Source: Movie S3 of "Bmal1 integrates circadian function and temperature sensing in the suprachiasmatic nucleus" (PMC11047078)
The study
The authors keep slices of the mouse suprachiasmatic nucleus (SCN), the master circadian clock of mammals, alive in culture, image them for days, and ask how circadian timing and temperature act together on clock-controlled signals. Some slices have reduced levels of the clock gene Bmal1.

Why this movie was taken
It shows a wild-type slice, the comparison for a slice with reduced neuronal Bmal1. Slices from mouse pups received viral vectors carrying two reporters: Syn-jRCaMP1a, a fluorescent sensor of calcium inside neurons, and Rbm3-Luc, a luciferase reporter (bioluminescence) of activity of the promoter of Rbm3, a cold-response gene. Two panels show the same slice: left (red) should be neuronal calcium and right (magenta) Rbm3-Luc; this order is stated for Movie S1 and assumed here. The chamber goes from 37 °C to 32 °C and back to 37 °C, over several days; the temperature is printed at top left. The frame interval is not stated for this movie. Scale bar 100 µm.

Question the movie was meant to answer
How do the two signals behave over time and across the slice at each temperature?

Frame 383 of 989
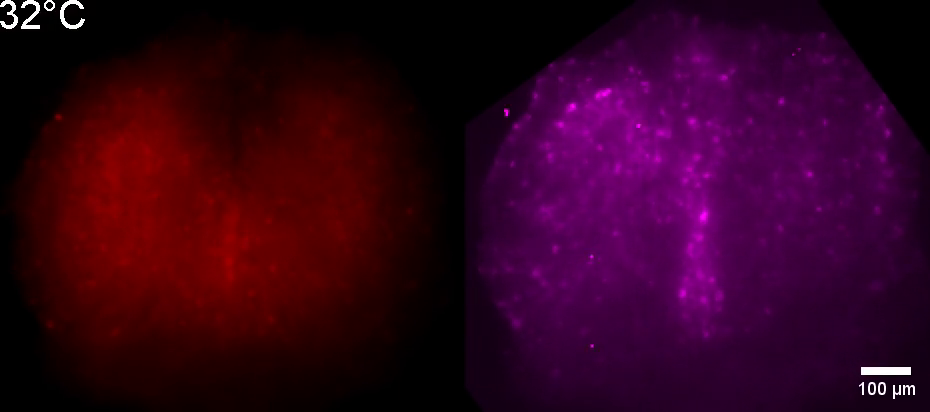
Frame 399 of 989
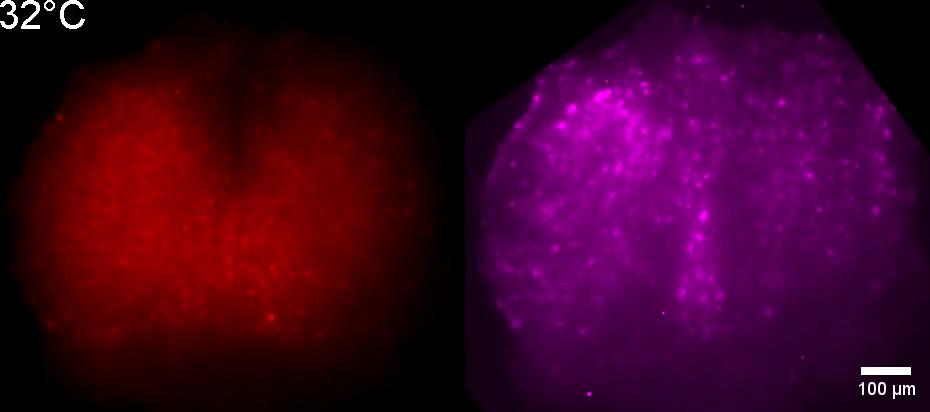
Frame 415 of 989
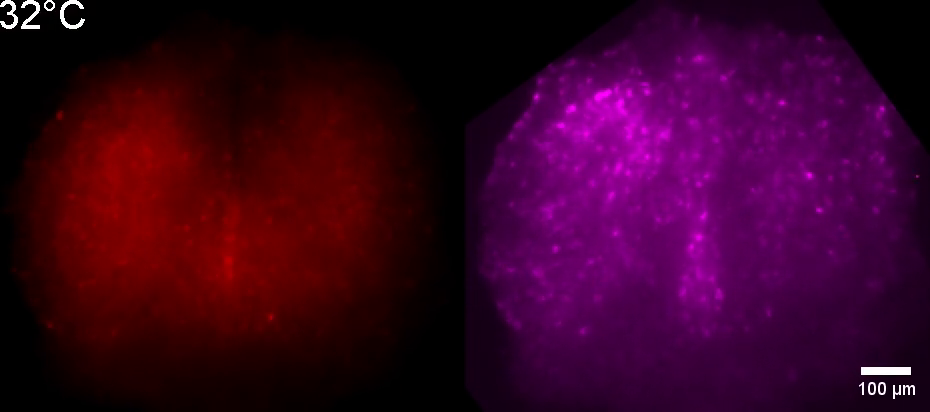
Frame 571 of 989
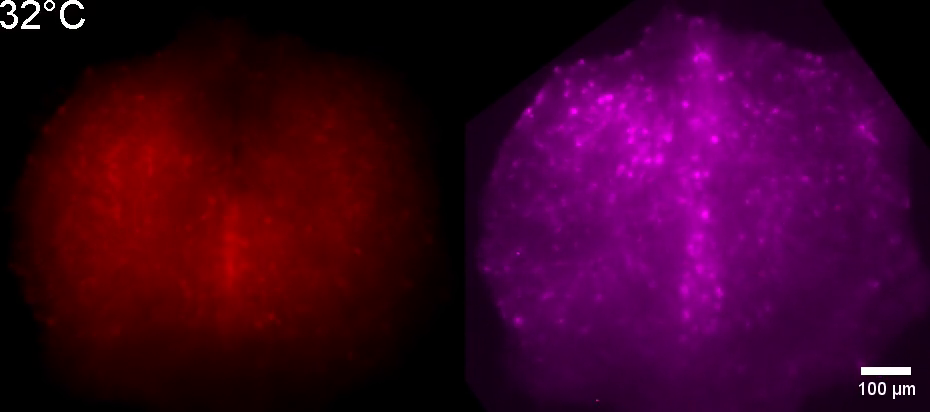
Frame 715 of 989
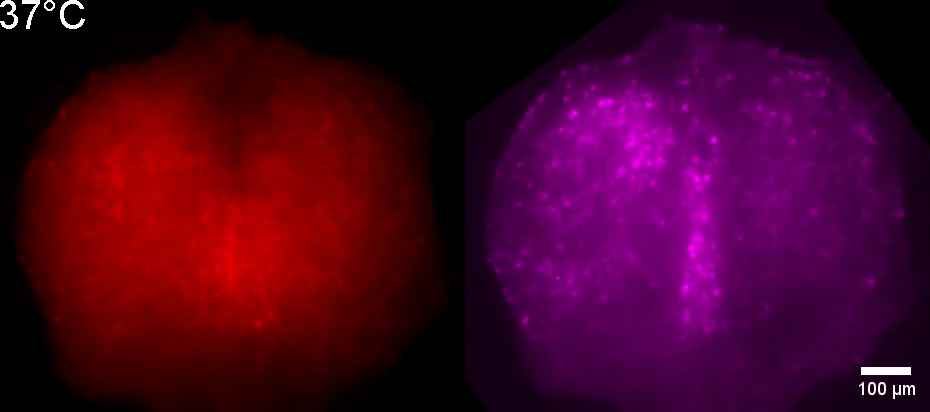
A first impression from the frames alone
Upper midline cells build Rbm3-Luc over days of cold and lose it within about one cycle of rewarming. Frames: the upper strip is a row of separate dim cells at 399-415. It brightens almost without interruption to a continuous bright band by 571-650, then falls by nearly half by 715, although the dorsomedial cells peak during that fall. Established: Rbm3 is cold-induced and luciferase turns over within hours. Inference: these cells may have a slow, multi-day cold response that is largely separate from the circadian promoter rhythm. The slow build-up and fast reversal are not explained by an immediate cold response. Against this, the strip had already changed at constant 37 °C before cooling and grew again after 803.

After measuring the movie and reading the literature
Cold-gene reporter glow swells at the midline
In one brain-clock slice, light from a cold-gene reporter along the upper midline rose slowly over about a week at 32 °C and roughly halved within about a day of rewarming; the paper already plots this slow rise and fall for whole slices, and here much of it is a diffuse glow that also comes and goes at constant 37 °C.

First, what could not be tested. There is one cooled wild-type slice, one focal plane, no constitutive luciferase and no cell marker, so reproducibility, axial focus, cause and cell type are open. Two tests came out against a cold-specific build-up: the strip re-rose at 37 °C as fast as in cold, and Movie S1, never cooled, also brightens for days.

The observation itself is real. Over about seven days at 32 °C the upper midline brightened from about 95 to 187 grey levels, and within about 26 h of rewarming it fell to 93. Of 75 interior boxes, 70 dimmed on rewarming. The three upper-midline boxes dimmed to 0.45-0.54, ranking 1, 2 and 4, against a median of 0.87 elsewhere. In cold they rose 1.71-1.90-fold, ranking 1, 4 and 7, against 1.34. The midline is the strongest place, not the only one.

The interpretation needs trimming. The paper already plots a slow ramp, rewarming spike, fall and re-rise for the whole SCN. The strip keeps a weak rhythm close in phase to the nuclei, and its fall pauses during their peak. Before cooling its steepest 12-h fall, to 0.68, was close to that after rewarming, 0.61; only over 26 h do they differ, 0.69 against 0.45. Much of the change is haze. Of ten spots followed, nine lost contrast on rewarming but only six by more than 40% at fixed positions, and only six gained it in cold.

Artefacts explain part. The flanks of the gap drew together by about 11 µm in cold, which may help the rise, but did not part on rewarming, while calcium there rose. The medium held only 100 nM luciferin, a condition in which luciferase activity can be long-lived and temperature-sensitive, so the time course may belong partly to the enzyme. PER2::LUC does not ramp, but is an imperfect control. Fig. S2A shows GFAP-labelled cells at the upper midline and little RBM3 stain along part of it, which does not favour a strong protein response there.

In the one other cooled movie, a Bmal1-reduced slice, midline and nuclei change together (6.3 then 8.1 %/day at the midline; 7.8 then 7.2 in the left nucleus). That mutant is reported to lack the cold response, so it is not a fair replicate.

What is left is a regional detail, in one slice, of a reported response: larger reporter loss on rewarming at the dorsal midline. I found no print report of that gradient. Replicate slices, a constitutive luciferase, saturating luciferin and Rbm3 mRNA staining would decide it.

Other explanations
1. Luciferase chemistry (about 15% as main cause, likely a contributor). The medium had 100 nM luciferin, far below the >=30 µM apparent Km in cells; luciferase activity lasts longer at low luciferin (about 2 h at 1 mM, about 2 days at 10 µM) and apparent Km changes with temperature (PMC5117186). For: a brief spike in the plotted regions at 669-671. Against: PER2::LUC does not ramp (Fig. 2B; Fig. S4), although a fusion protein is an imperfect control; and enzyme kinetics alone do not give a regional gradient. Not testable here: it needs a constitutive luciferase or saturating luciferin.

2. Tissue movement, focus or thickness (about 17% as main cause, likely a contributor to the rise). For: the flanks of the midline gap approach by about 6 px (about 11 µm) between frames 400 and 600 and the edge drifts; a dark round gap is visible at 325-333 and about 719; haze changes more consistently than resolved spots. Against for the fall: flank separation stays at -8.9 to -8.7 px over 658-740, and calcium at the same place rises (58.6 to 75.8) rather than falls. Axial focus cannot be tested in a single plane, and calcium is a weak control because few midline cells carry it.

3. Drift of viral expression or culture state coinciding with temperature (about 8%). For: pre-cooling decline, later re-rise, Movie S1. Against: slope reversal at the rewarming label.

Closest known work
PMC11047078 (source; passages, Figs 1-5 and S2, S4, S5, S7 opened) is the nearest: same reporter, same slow rise in cold, fall on rewarming and re-rise for the SCN as a whole. Left as new: only that, in one slice, size is greatest at the dorsal midline. PMC3720612 (passages opened): endogenous RBM3 mRNA in WI26 cells up at 25 °C by day 1 and near control after 24 h at 37 °C; reversal time matches, cell type, temperature and lack of spatial axis differ. PMC5117186 (passages opened): luciferase turnover depends on luciferin and apparent Km on temperature; a technical account, not Rbm3. PMC10165353 and PMC10350819 (search abstracts only): cold RBM3 induction depends on poison-exon splicing, which a promoter reporter may not capture (inference). Searches for RBM3 in ependymal, ventricular or SCN glial cells gave no regional time course like this; that is a limited search.

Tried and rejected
Splices: jumps at 333/335 and (red panel) 801/803 do not coincide with the midline fall; 669/671 is a brief brightening of the plotted regions. Saturation: at most 3.5% of pixels. No repeated frames at 2-frame sampling. Lateral reopening of the gap as cause of the fall: rejected. General dimming as cause of the fall: not supported. 'Fully separate from the rhythm': rejected. 'Largest fall of any non-edge region', which I wrote first: narrowed to ranks 1, 2 and 4 of 75 boxes. Offset choice: ranks stable for 0-30 grey levels, apart from one fall rank moving from 4 to 6 and one rise rank between 3 and 5. Ratios at tissue edges in a check (some negative) are offset errors and were ignored.

